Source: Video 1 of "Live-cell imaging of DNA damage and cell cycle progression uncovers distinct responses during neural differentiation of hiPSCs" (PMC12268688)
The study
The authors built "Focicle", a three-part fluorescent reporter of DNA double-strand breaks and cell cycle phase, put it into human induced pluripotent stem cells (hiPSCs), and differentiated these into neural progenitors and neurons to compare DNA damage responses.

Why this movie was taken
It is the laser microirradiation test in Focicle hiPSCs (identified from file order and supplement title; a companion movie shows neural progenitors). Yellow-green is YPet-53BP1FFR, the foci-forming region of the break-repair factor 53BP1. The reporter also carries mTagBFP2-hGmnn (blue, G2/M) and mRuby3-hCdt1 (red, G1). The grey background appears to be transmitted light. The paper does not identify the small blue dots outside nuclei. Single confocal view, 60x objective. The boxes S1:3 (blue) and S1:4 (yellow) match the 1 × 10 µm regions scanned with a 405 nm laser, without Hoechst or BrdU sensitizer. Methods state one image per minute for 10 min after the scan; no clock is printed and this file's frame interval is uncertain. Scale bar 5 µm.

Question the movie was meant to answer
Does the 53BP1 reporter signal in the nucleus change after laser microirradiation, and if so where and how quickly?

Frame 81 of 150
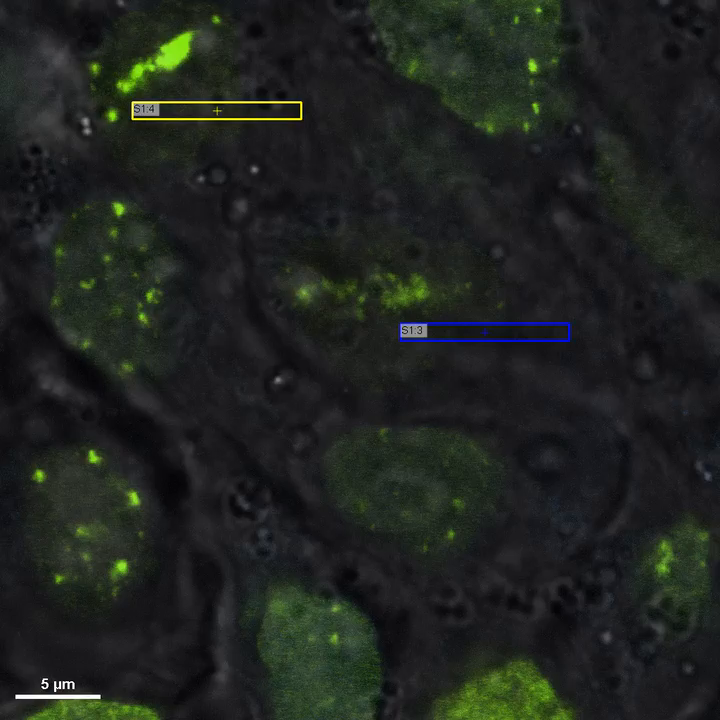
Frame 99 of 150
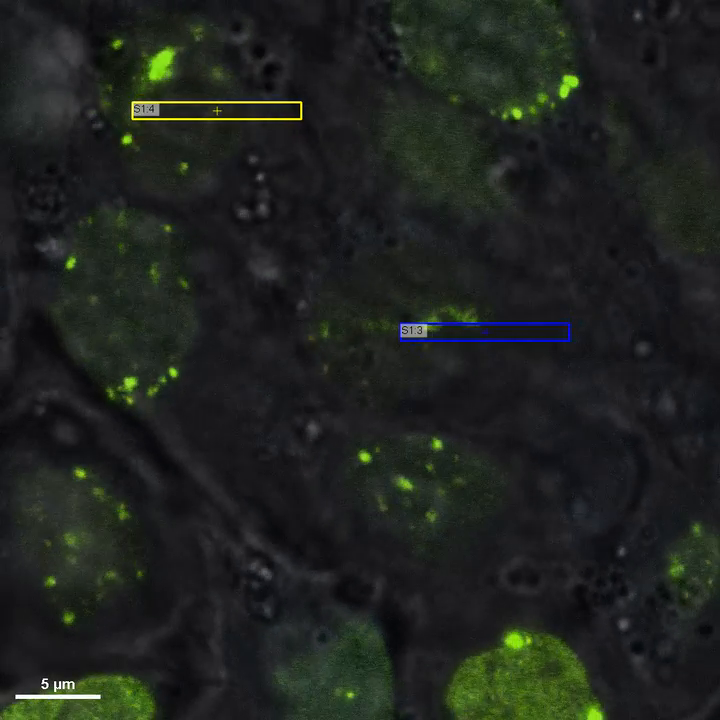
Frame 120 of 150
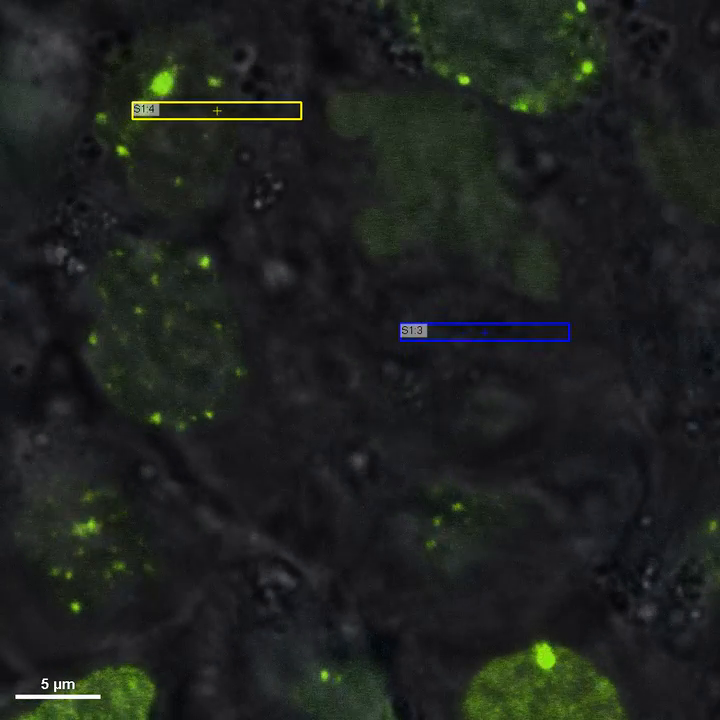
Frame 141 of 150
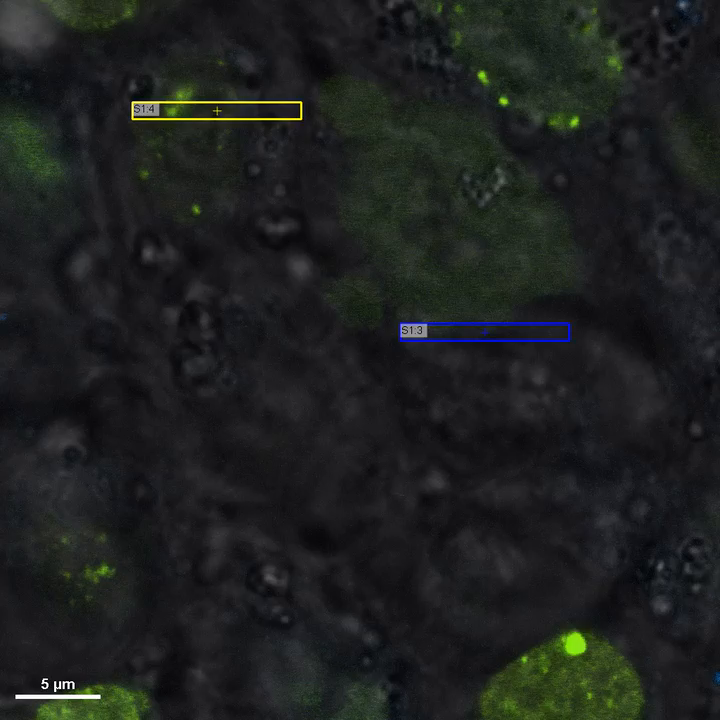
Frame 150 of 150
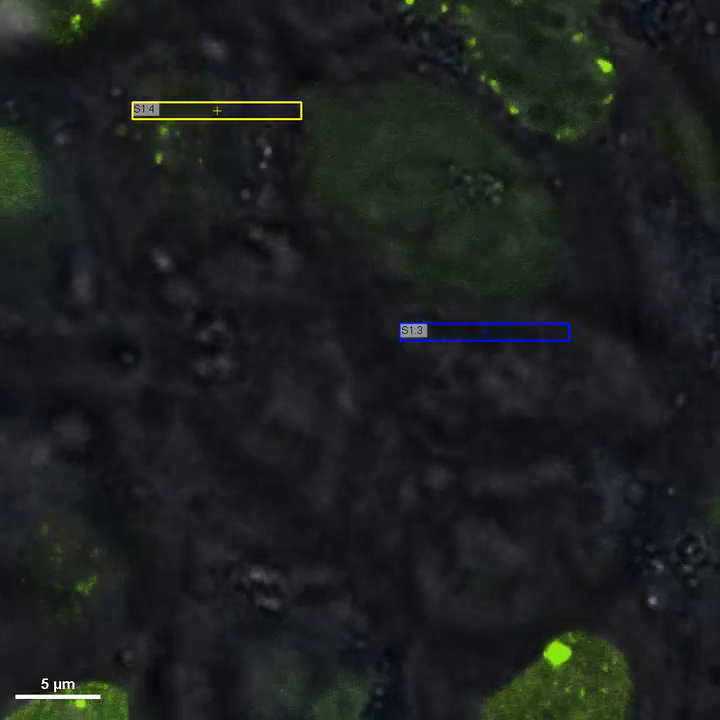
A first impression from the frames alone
A cell with diffuse, focus-free 53BP1 reporter blebs vigorously, then rounds into a smooth oval. Seen: a faint focus-free patch grows from about frame 86. It pushes out rounded, reporter-filled bulges from about frame 114, which appear and retract between images. At about frames 132-145 it is a broad mottled body, and by frame 150 a smooth oval. Almost every other nucleus in focus holds foci. Reporter inside blebs suggests it is loose in the cytoplasm, so the nuclear envelope is probably open or leaky. Established in other cells: mitotic phosphorylation keeps 53BP1 off damaged chromatin, stem cells can bleb without dividing, and apoptotic blebs can retract. Inference: this may be an undamaged neighbour entering mitosis, with loss of reporter binding and cortical blebbing seen in one cell. Early apoptosis is the main alternative. No chromosomes are resolved.

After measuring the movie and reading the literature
Unscanned stem cell blebs while its reporter spreads
In one unscanned human stem cell, an evenly spread, spot-free DNA-repair reporter fills short-lived bulges before the outline becomes a large smooth oval; the cell is probably in mitosis, but this was not tested and early cell death is not excluded.

Mitosis is not proven here: the file has no DNA, envelope or death label, and no division is seen. What is secure is the behaviour of one cell in one movie.

Below the large upper nucleus, a cell that was not scanned comes into view while its neighbours form foci. The file holds about 51 distinct images. A diffuse patch is faint by frame 64 and clear by 84-86. In 10 of the 11 images from frame 114 to 144 it carries round, reporter-filled bulges, 17 sightings of 3-22 square micrometres; none is measured at 147 or 150. Consecutive outlines overlap by as little as 0.59, while three neighbouring nuclei stay correlated at 0.75-0.94. Drift, splicing or stacked blurred nuclei would not do this, so the blebbing is real.

The cell has no foci in the three images where it is segmented alone; the three sharp neighbours counted have 5-26. Reporter level in most bulges matches the body, and reporter surrounds a cluster of granules. The inference is that a normally nuclear reporter has spread through the cell.

Part of the first reading needs trimming. Area rises from about 54 to 191 square micrometres and ends at 151, but the scanned nuclei leave the focal plane over the same period. Growth and final oval mix shape with focus. The envelope was not seen to open: reporter level shows no step.

Mitosis before anaphase remains the best reading, at about 60%. Mitotic cells have essentially no 53BP1 foci, with 53BP1 largely off chromatin (PMC2811157). Reporter-poor patches persist between images in 7 of 7 pairs, above shifted controls, as chromosomes would, but organelles or a nucleus could also do so. Colour resembles the geminin-positive upper nucleus at frames 102-129, but the blue ratio turns negative at 138 and 147 and other nuclei overlap in red ratio, so cell-cycle phase is undecided.

Early apoptosis or light damage is the main rival, about 24%. Dynamic blebs of human embryonic stem cells retract in about 22 s and apoptotic ones in 64 s (PMC6414319); stated sampling is one minute. No fragmentation and a smooth last image lean against death without excluding it.

The source paper shows no such cell in the searched text, Figures 1, 2, 6 and 7, or the supplement; 0 of 1 other movies repeats it. Loss of 53BP1 signal already marks mitosis in time-lapse (PMC4479605), and stem cell blebbing is described. This is one unlabelled example of known behaviour.

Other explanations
1. Early apoptosis or light damage with a leaky nucleus, about 24%. For: repeated 405 nm exposure, irregular bulges, leaked reporter, low death threshold of pluripotent cells (abstract of PMC6411485). Against: no shrinkage or fragmentation, smooth at the end. Retraction time cannot separate them: 22 s dynamic versus 64 s apoptotic in hESCs (PMC6414319), with images stated to be 60 s apart.
2. Mitosis that fails or dies, about 9%; not separable.
3. Interphase dynamic blebbing, about 5%. Against: a nuclear reporter should not fill blebs.
4. Overlapping blurred nuclei or static bulges crossed by drift, about 2%. Against: bulges 2-5 um wide mostly last one image while small foci nearby persist for many.

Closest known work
Nearest: PMC2811157 (opened by search terms): mitotic cells have essentially no 53BP1 foci and 53BP1 is largely excluded from chromatin. Same: diffuse, focus-free 53BP1. Differs: no live reporter or blebs in the passages read.
PMC4479605 (opened): live 53BP1-mCherry, mitosis scored partly by loss of its signal; no blebs in the passages read.
PMC6751209 (opened): mitotic 53BP1 phosphorylation; mechanism only.
PMC6414319 (opened): dynamic and apoptotic blebbing in freshly plated hESCs, and notes polar blebs in cytokinesis; no 53BP1.
PMC6251881 (opened): original Focicle; no match for mitosis, mitotic or apoptosis terms.
PMC10418648 (opened): pluripotent mitosis review; no match for bleb, rounding or cortex.
PMC6411485 (abstract only): prometaphase arrest rapidly kills human pluripotent cells.
Left as new: only the combination in one colony cell, blebbing with a spread 53BP1 reporter.

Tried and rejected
Growth read as rounding: confounded with focus drift. Geminin call: blue bleached and background-dependent, negative at 138 and 147. Seeing the envelope open: no step in reporter level. Patches as chromosomes: persistent in 7 of 7 pairs, but small, threshold-dependent, in block-compressed colour, and not a plate. Bleb lifetime as a death test: sampling too coarse. Spot counts at frames 102 and 117: unusable, the cell is merged with the upper nucleus. First mask merged objects; replaced by a check.

